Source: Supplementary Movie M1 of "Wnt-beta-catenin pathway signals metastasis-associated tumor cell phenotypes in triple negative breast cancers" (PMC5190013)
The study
The authors use triple-negative breast cancer cell lines to ask whether Wnt-beta-catenin signalling has a role in cell behaviours linked to metastasis, using drugs such as sulindac sulfide, which they use to lower beta-catenin, as well as siRNA.

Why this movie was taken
Live MDA-MB231 cells were scratched to leave an open, fibronectin-coated area and filmed with vehicle (control) or with 50 µM sulindac sulfide. This file is probably the vehicle control, but neither the frames nor a caption state the treatment. It is a single grey-scale panel of transmitted light (the paper says bright-field, 10x objective), with no fluorescent marker. Optical sections were collected 0.95 µm apart; the frames are labelled Z = 29.00. Images were taken every 10 min; the printed clock, in seconds, runs from about 7 s to 53,421 s (about 14.8 h) over 90 frames. No scale bar.

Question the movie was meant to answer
How do the cells beside the scratch behave over time, and does the open area change?

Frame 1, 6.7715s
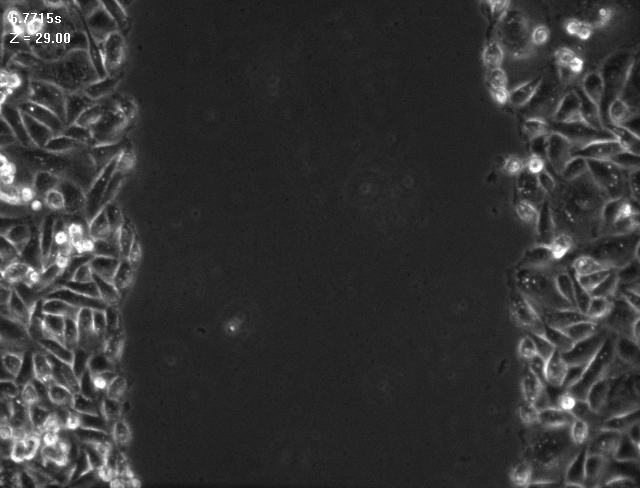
The system is two crowded fields of MDA-MB-231 cells facing a strip from which cells have been cleared. This triple-negative breast cancer line is known from other work to be mesenchymal, with little E-cadherin, so its cells tend to migrate as loosely connected individuals more than as a cohesive sheet. Normally, loss of neighbours frees a cell's edge to polarise: Rac-driven actin polymerisation pushes out a lamellipodium, integrins grip the fibronectin, and myosin contraction pulls the rear forward. The experiment asks whether cells fill the strip and, by comparison with sulindac sulfide, whether lowering beta-catenin alters that; the treatment here is probably vehicle, but that is not stated.

At this moment invasion has not visibly begun. Both margins are fairly straight, and the gap is many cell lengths wide and essentially free of spread cells. Behind the margins, angular and spindle-shaped cells lie tightly packed, with a few much larger, flatter ones among them. Border cells are compact, several rounded, with at most a thin rim and no long protrusions, as expected soon after scratching. Bright, round cells, single or clustered, are weakly attached; they could be mitotic, dying or scratch-damaged, and one frame cannot distinguish these.

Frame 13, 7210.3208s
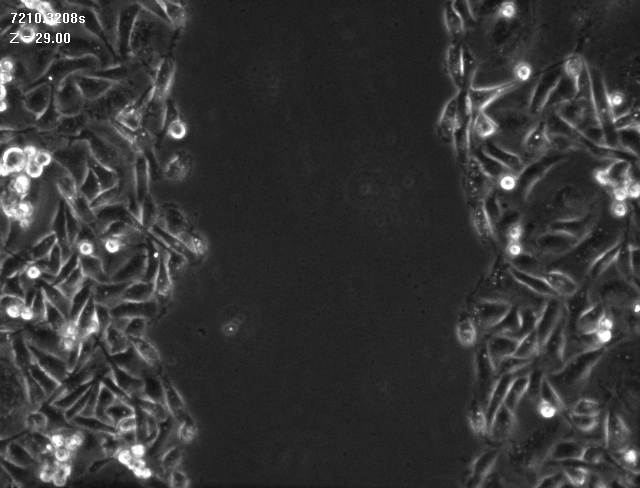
Both cell fields have begun to invade the strip, which is about a quarter narrower after two hours. The fronts move from the first ten-minute interval, each side gaining about equally, while debris on the bare substrate stays put, so this is real cell movement. No lag is visible, so the border cells had probably begun to polarise and grip the fibronectin before filming started. Two hours is too short for proliferation to explain much of the advance, since this line takes about a day or more to double.

The fronts have become scalloped: small groups lead as bulges while cells between them lag, and one cell beside the left margin looks nearly detached. Yet most border cells stay in contact, several lying along the edge, so the advance is more front-like than the first note's emphasis on individuals suggested. Behind them, cells have elongated, shifted and exchanged neighbours, so followers are motile too, probably using space released by the leaders. Some leaders carry a thin, dark, uneven outer rim, probably a ruffling lamella. Next to the nearly detached cell, another border cell has drawn in to a bright sphere; mitotic entry and loosening are both possible.

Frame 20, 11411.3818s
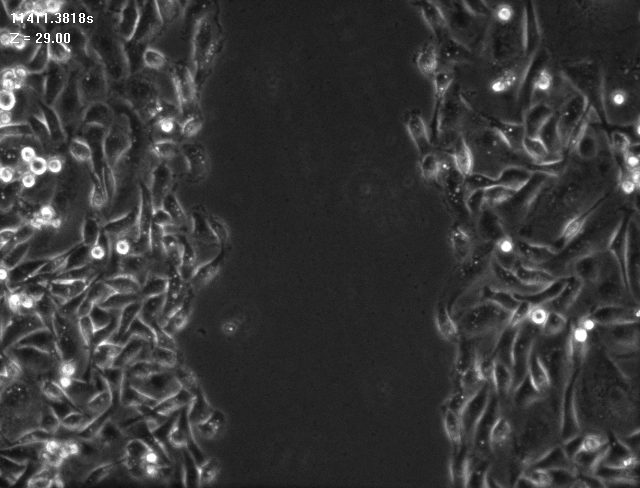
Both fields keep invading, only slightly more slowly than before, taking roughly another fifth off the strip's width in 70 minutes. The two fronts contribute about equally, so cells on each side probably sense free substrate alike. On the left, the leading group has broadened: its outward-pointing spindle tip gave way to curved cells behind a thin, uneven rim, probably a lamella. The nearly detached cell there did not escape; neighbours have closed up behind it. On the right, a few elongated cells lead, still touching followers, which points to individual motility with loose, changeable contacts.

The border cell that had rounded up at the left front stayed round for about 30 minutes more, then became two touching round cells within ten, which soon dimmed: a likely division right at the free edge. Other round cells are not one population. Within the right field, one flattened early and another rounded up late, which could be mitotic exit and entry. A pair in the left field stayed round throughout, more like loosely attached or dying cells.

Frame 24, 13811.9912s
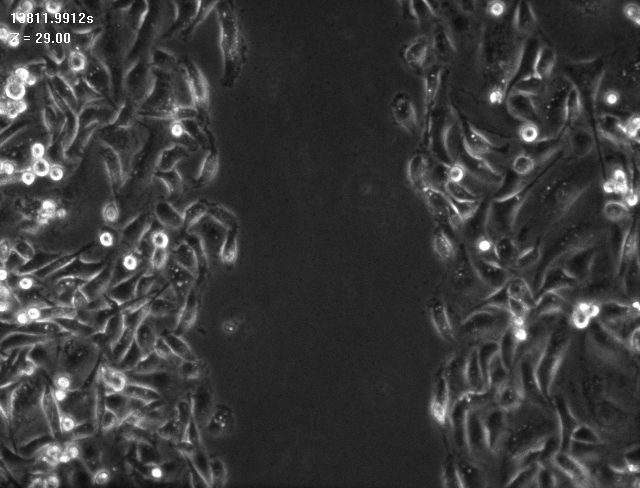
Invasion continues at a slightly slower pace: the strip loses roughly another eighth of its width in 40 minutes, both fronts contributing, but the leaders now separate more from their followers. High on the left margin, a long, flat cell has moved ahead with bare substrate opening behind it. Across the gap, an oval cell that was touching the front now lies just beyond it. Leader traction has probably outpulled weak cell-cell contacts, favouring the individual migration expected of this line, although thin connecting processes could go unseen. The advance stays uneven: the lower-middle left margin hardly moves, while the leading group above it bends into an arch ending in a downward-pointing cell, so polarity is not strictly toward the gap.

Just behind the right front, a spindle cell shortened and rounded up stepwise, suggesting mitotic entry, though detachment is possible. Deeper in, a round cell gave way to an elongated, granular form, with small bright bodies persisting there; division and fragmentation both remain possible.

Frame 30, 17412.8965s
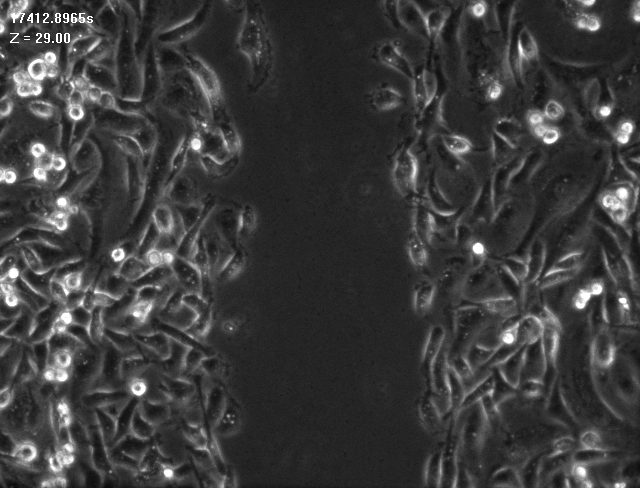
Both fields keep invading at a similar or slightly slower pace: the strip loses roughly a sixth of its width in an hour, with each front contributing. The advance now depends more clearly on individual leaders. The long cell already separated from the left front crawls on sideways, its long axis still parallel to the margin, so its elongation does not mark its direction of travel. Probably a broad lamella along its gap-facing side pulls it. Opposite, two cells with spiky edges, probably ruffles or retraction fibres, lead the right front. Lower down, both margins gain less, and the left arch has become small cells flanking a flatter region.

Division goes on behind both fronts. In each field a bright round cell was replaced within ten minutes by two touching round cells; the left pair stayed together and later dimmed, although no furrow was caught in either. Another cell in the left field rounded up and remains round, its fate unclear. The rounded cell behind the right front lost its bright outline early, probably by re-spreading, which argues against death. Such occasional divisions cannot account for this advance; migration does.

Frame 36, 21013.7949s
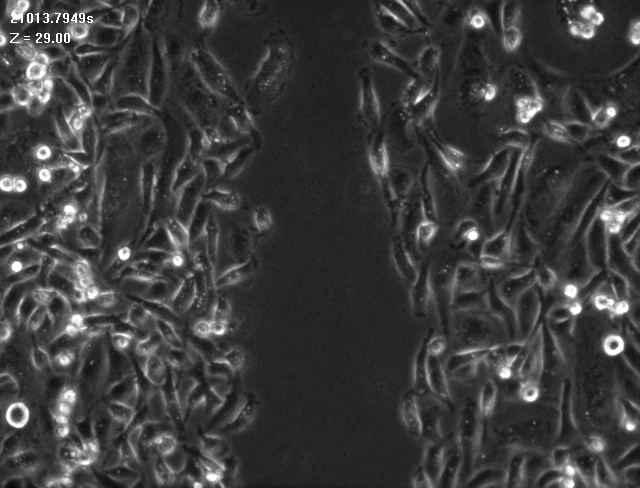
Both fields keep invading, and the strip loses roughly a further sixth of its width in this hour, mostly in its upper half, where leaders are now less than half as far apart as the lower margins are. The long leader on the left crawls on and tilts, with a broad, ragged lamella facing the strip, while an elongated follower reaches its trailing end. Its separation was therefore temporary, which favours loose, remakeable contacts over permanent escape. Opposite, the oval leader stretches into a spindle and lines up nearly end to end with an advancing neighbour. Both lie along the margin, probably a compromise between neighbour contact and pull toward free fibronectin.

A cell at the left margin drew in to a round body, stayed round about 30 minutes, then became two touching cells within ten: almost certainly mitosis, again showing that front position does not prevent cycling. Deep in the right field an unusually large cell rounded up early and remains round, possibly a polyploid cell in slow mitosis, though detachment is possible. Migration still dominates the closure.

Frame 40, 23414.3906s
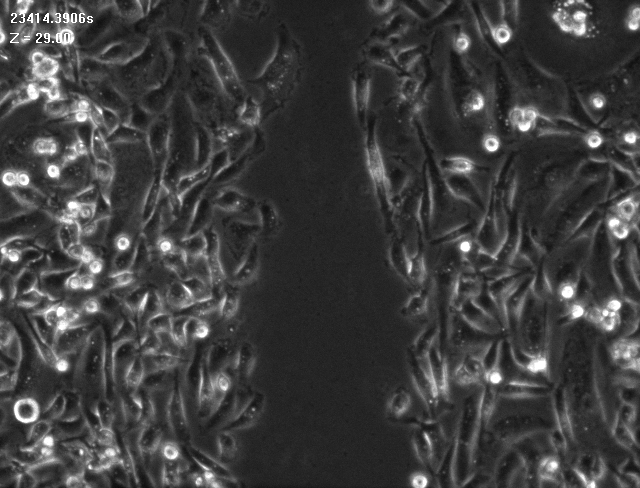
Both fields keep invading at a similar or slightly slower pace, the strip losing roughly a tenth of its width in 40 minutes. The upper left leader bends into a crescent, drawn to a point along the margin with its ragged lamella facing the gap, while a compact follower stays at its trailing end. Traction is probably spread along its broad outer side. Lower on that margin, an oval border cell spreads into a curved form with a thin outward rim, probably renewed lamellipodial protrusion. The upper right leaders stay aligned end to end and gain little, whereas an oval cell now projects from the lower right front, so leadership is shared and changeable.

Of a touching round pair at the left margin, only one cell stays bright; the other probably re-spread, as a post-mitotic daughter would. The very large round cell deep in the right field became a lumpy, granular body, suggesting abnormal division or blebbing death; separate daughters are not clear.

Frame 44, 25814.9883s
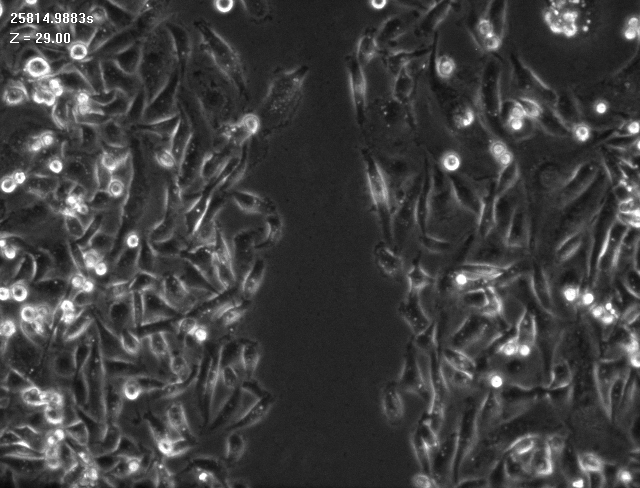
Both fields keep invading, but more slowly, with the strip narrowing by less than a tenth in 40 minutes. Much of the leaders' movement now runs along the margin. The upper left leader shortens and swings its pointed upper end round from the margin toward the gap while its ragged outer rim persists, probably because adhesions along its inner side released as the point kept its grip. The follower at its trailing end tightened into a sphere, perhaps entering mitosis. Across the strip, the end-to-end leaders pulled apart along the margin, and an oval cell below them now projects into the gap; contacts between leaders remain temporary.

In the left field, a very large cell that had stayed round became a cluster of at least three rounded lobes within ten minutes. This suggests multipolar division of a polyploid cell, although blebbing death is possible. In other work this line often carries extra centrosomes, which predispose to such divisions [PMC12121739]. In the right field, an ordinary-sized sphere became two touching cells within ten minutes, a likely division. The lobed body deep in that field first showed four or more rounded lobes, then drifted to the edge of view; multipolar division and death both remain open.

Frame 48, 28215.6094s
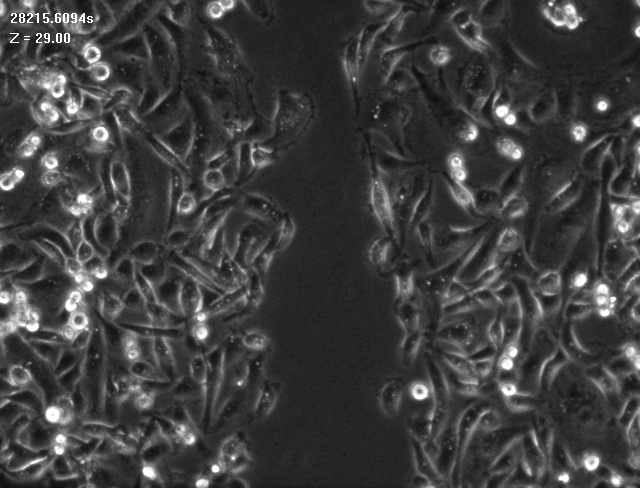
Both fields still advance, but slowly and unevenly, the strip losing about a tenth of its width in 40 minutes. The upper left leader has changed shape more than it has moved: within ten minutes its gap-facing point gave way to a broad, convex front, which persists with a narrower rear trailing toward its followers. This fan probably reflects a spread-out, Rac-driven lamella. Lower on both margins, the left arch and a flattened oval cell opposite push outward, while the oval cell low on the right front barely moves.

Division is now conspicuous behind the fronts. One round cell in the right field became two touching cells within ten minutes. In the left field, one rounded early and became a smaller pair about 30 minutes later; another long-round cell also split, and its products soon dimmed, probably re-spreading. The round follower behind the leader lost its bright outline; division is unclear. These add cells, but local front movement still drives closure.

The three lobes of the very large left-field cell stay distinct for about 30 minutes; then at least one flattens beside a remaining sphere. Re-spreading favours multipolar division over blebbing death. The lobed body deep in the right field is mostly out of view, so its fate stays undecided.

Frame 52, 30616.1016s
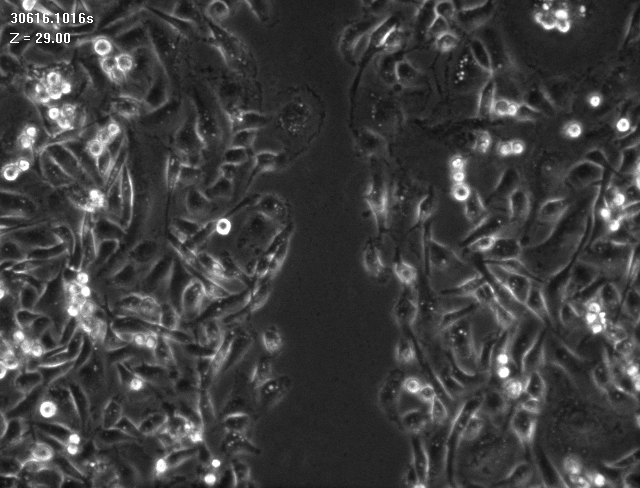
The strip narrows slowly, by about a tenth or slightly more along most of its length, and opposing edges at its upper part come within about a cell width. The upper left leader closes distance by spreading: its fan becomes a thin, rounded disc with a ragged rim, while its granular centre hardly shifts. Protrusion probably continues broadly without the rear contraction that would carry the body forward. Opposite, a broad, flat edge moves out at the upper right front, while the spindle below it shortens and loses its outline. On the lower left, two small cells push ahead of a lagging margin.

Just behind the lower right front, a round cell became two touching, somewhat unequal cells within ten minutes, probably a division near free substrate. In the left field, a bright round pair flattened within about 20 minutes, suggesting re-spreading, and another cell appeared as a bright sphere behind the arch only at the end, probably entering mitosis, though detachment is possible.

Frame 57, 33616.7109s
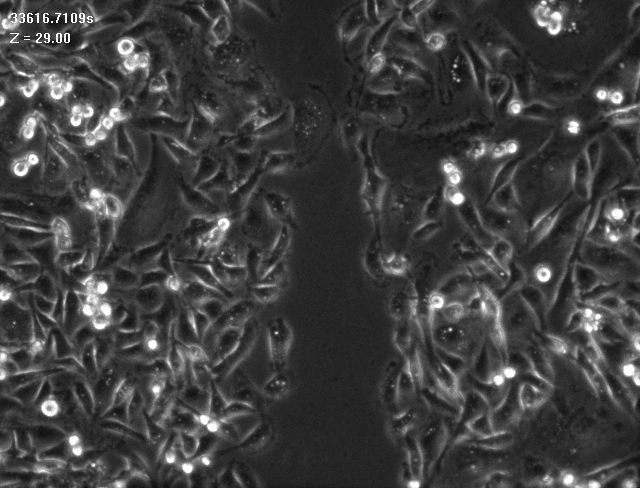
The strip narrows by roughly a tenth in 50 minutes, and only a thin sliver separates the closest opposing cells; contact is not yet visible. The upper left leader's granular centre has now moved forward behind its rim, so the body is catching up with the earlier spreading, probably through adhesion release and contraction at the rear. Opposite, border cells draw out into a thin chain along the margin, probably stretched between anchored neighbours rather than heading straight across. Two small lower-left leaders line up end to end along the edge, while cells at the lower ends of both margins also gain ground.

The bright sphere behind the left arch stayed round for about 20 minutes, became two touching cells, and one then flattened. This supports mitosis over detachment. The unequal pair at the lower right front soon lost its brightness, probably by re-spreading. Deep in the right field, two separate bright cells came to lie side by side, which mimics division but suggests loose attachment.

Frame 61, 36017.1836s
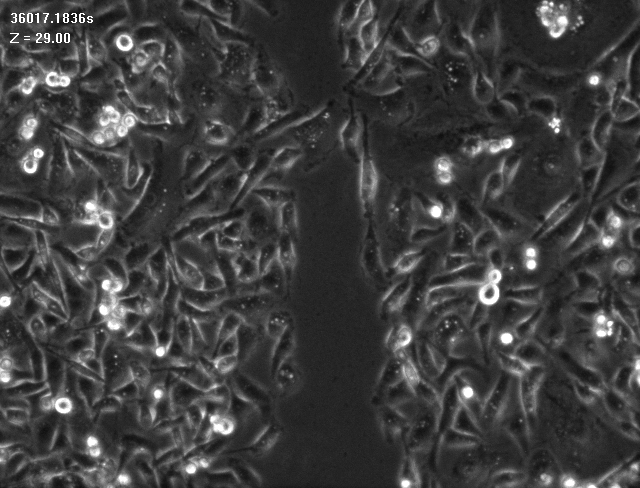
The fronts have nearly met at the upper part of the strip, where only a sliver remains; contact is possible but not resolved. The upper left leader has lost its disc outline and edged forward, while a long spindle follower slides beside it until its tip reaches the gap in the last 20 minutes. Leadership is thus passing to a follower, probably as free fibronectin runs out ahead of the leader. The right-hand chain stays drawn along the margin, with one cell now a thin, taut spindle, and gains almost nothing in the middle. The lower margins still close by roughly a tenth.

Deep in the right field, a long-round cell became two equal, touching cells within ten minutes, probably a division. Nearby, an elongated cell rounded up within about 20 minutes and ended beside a smaller round one; mitotic entry is likely, but whether the two are related is unclear. The two bright cells that had come together moved apart again, supporting loose attachment.

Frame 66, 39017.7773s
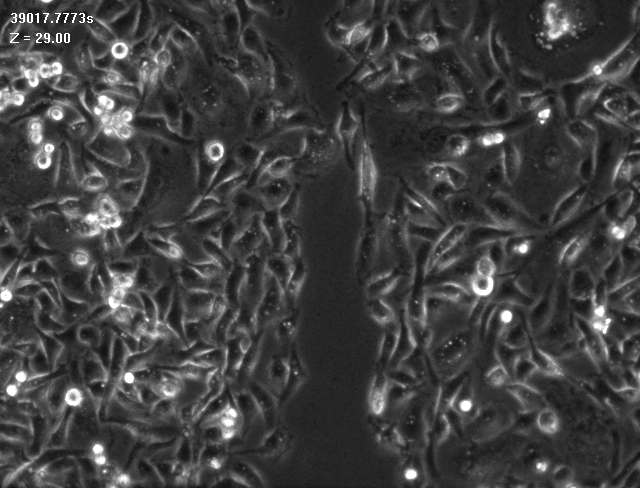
The two fields come within touching distance at their closest point, but no lasting join forms. Near the top, the long follower pushed its tip across the remaining sliver until it nearly or actually touched a small spindle in the opposing chain, held there for about 20 minutes, then withdrew. Contact inhibition, in which touching another cell suppresses protrusion, could explain this, but ordinary retraction is also possible. The earlier leader now fills the site again as a rounded, granular cell, so the follower's takeover was temporary. In the chain opposite, a spindle shortened and then re-extended along the margin without crossing. Lower down, both fronts gain more, narrowing the strip by roughly a fifth.

In the left field, a round cell became two touching cells and lost its brightness within ten minutes more, probably division and re-spreading. Deep in the right field, only one member of the previous equal pair has lost its brightness; the other is still a bright, compact body, so re-spreading of both daughters is not shown. The large round cell there has not divided. A separate lobed body, resting on a very large flat cell at the upper right, has become an irregular mass with scattered fragments, consistent with death.

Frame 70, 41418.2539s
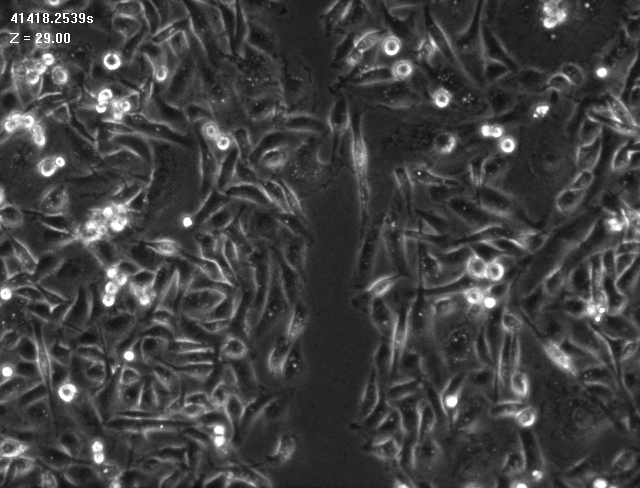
The fields keep closing in, and the strip loses roughly a further tenth to a fifth of its width over most of its length. At the upper bottleneck the chain opposite edges into the sliver, while a slender left-hand cell lies across the site above the granular leader. They may now touch, but no continuous bridge is resolved. Lower on the right, a bright border cell gives way to flatter, elongated cells nearer the gap, probably through renewed spreading.

Several cells near the upper right front round up at different times and stay round, probably entering mitosis. In the left field, a cell round for at least 30 minutes becomes two touching cells in the last ten, a likely division. The large round cell deep in the right field has finally given way to at least two round cells, updating the last note; crowding hides whether there were more. Elsewhere on the left, a cell shrinks within 20 minutes to a small, bright sphere and does not re-spread, suggesting apoptosis over mitosis.

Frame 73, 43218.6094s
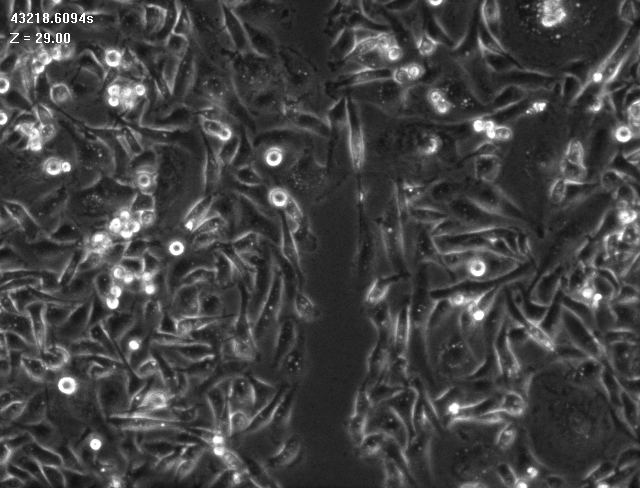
The fronts still advance, and most of the strip narrows by about a sixth or slightly more in 30 minutes. At the upper bottleneck, the slender left-hand cell presses its tip against a small cell of the opposing chain, so contact now looks likely. That small cell stays beside its own chain neighbour, a taut spindle, so for the moment it links both fields. Below it, the thin, jagged lamella of the granular left leader also reaches toward the spindle. The spindle pulls out a long, thin process along the margin, probably under tension between its attachments, without crossing.

Rounding and division stand out more. Two cells just behind the left front become bright spheres within 20 to 30 minutes, and a spindle cell deeper in that field shortens stepwise into another; gradual rounding without shrinkage favours mitotic entry, so these cells probably suspend crawling. Near the upper right front, two previously round cells become doublets within ten minutes, supporting the earlier mitotic reading. In the right-field round pair, one cell loses its bright outline, probably by re-spreading, while the other stays round. The small left-field sphere turns lobed without re-spreading, strengthening the case for apoptosis.

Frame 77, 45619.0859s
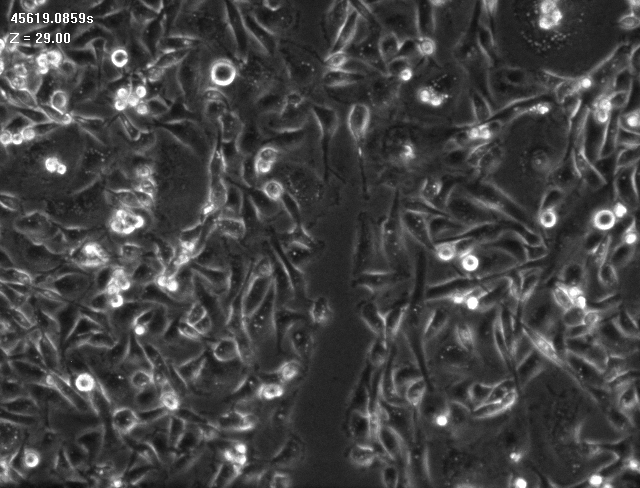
The fronts close unevenly. A compact, ruffled border cell on the middle left crawls out and narrows the strip there by about a third or more, while the lower strip loses roughly a sixth or more. At the upper bottleneck, a cell changes sides. The small cell that had belonged to the right-hand chain lies beside its spindle neighbour for about 30 minutes, against the slender left-hand cell on its other side. It then parts from the spindle and ends at the left margin, trailing a thin process, and bare substrate opens where the two chain cells had been together. The fields have therefore touched, and cell contacts proved weak enough for one cell to exchange neighbours across the gap. The spindle's body shortens into a teardrop trailing a long process along the margin, probably by actomyosin contraction against a remaining attachment.

Behind the left front, one round cell elongates into a likely pair within ten minutes, the other forms a doublet about 30 minutes in, and the deeper sphere gives way to two touching bodies at the end. This supports mitotic entry. In the right field, further cells round up, one beside a sphere that stays full-sized, so probably a neighbour rather than a daughter. An unusually large sphere appears in the upper left field within ten minutes; mitotic rounding or loose attachment remains possible.

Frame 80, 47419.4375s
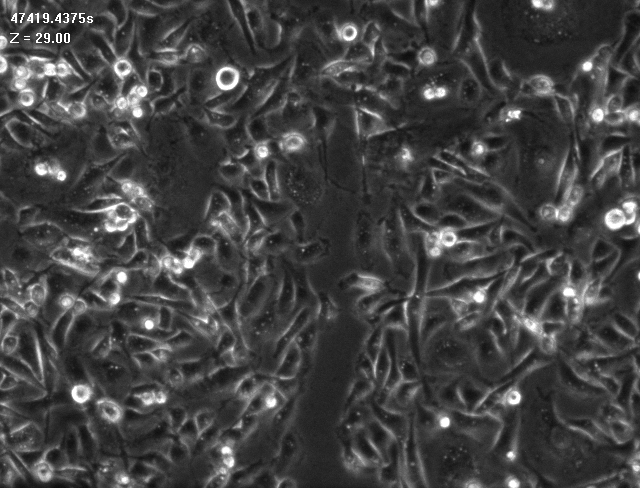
The middle of the strip becomes a second bottleneck, now mainly from the right. Within the first ten minutes a border cell there pushes a blunt tip toward the ruffled left-hand cell, then mostly holds, while the ruffled cell gains little; contact is not visible. Local protrusion is uneven, since the lower strip narrows by about a sixth to a fifth. At the upper bottleneck, the teardrop body re-flattens in the last ten minutes while its long process stays in place, supporting a firm attachment at the far end. A thin line runs from the process of the small cell that changed sides to the far end of that long process, probably a fibre or membrane edge still linking the two former neighbours. Together they now enclose a pocket of bare substrate.

Deep in the right field, a sphere stays round for 20 minutes, then gives way to two touching, dimmer cells, a likely division. A lower-left round cell also forms a doublet. The very large upper-left sphere persists, so slow mitosis and loose attachment both remain possible.

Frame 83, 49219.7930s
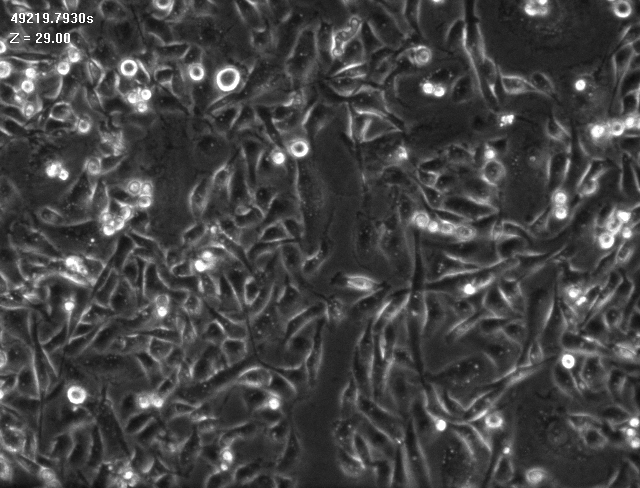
The two fields now probably touch in several places, leaving an upper pocket of bare substrate and a narrow lower strip. At the top, dark processes and cell bodies from both sides run together, so the opening there looks closed. The pocket's lower end is bounded by a faint, jagged edge, probably a thin lamella spread between the left leader and the flat cells opposite. At the middle bottleneck, the right-hand border cell pulls out into a taut spindle pointing left, while a ruffled left-hand cell comes up against its lower side. Any bridge there is only a cell or two wide, and weak adhesion may not hold it. The granular left leader changes from an oval to a narrow form along the margin in the last ten minutes, so it is re-aligning rather than crossing. The lower strip loses a third or more of its width.

Division continues: a large right-field sphere becomes two touching cells within ten minutes, and a sphere behind the middle of the right front gives way to a row of bodies, probably including its daughters. A partly rounded cell behind the left leader becomes a full sphere, probably entering mitosis. A sphere near the top turns lobed at the end; blebbing division or death remains open.

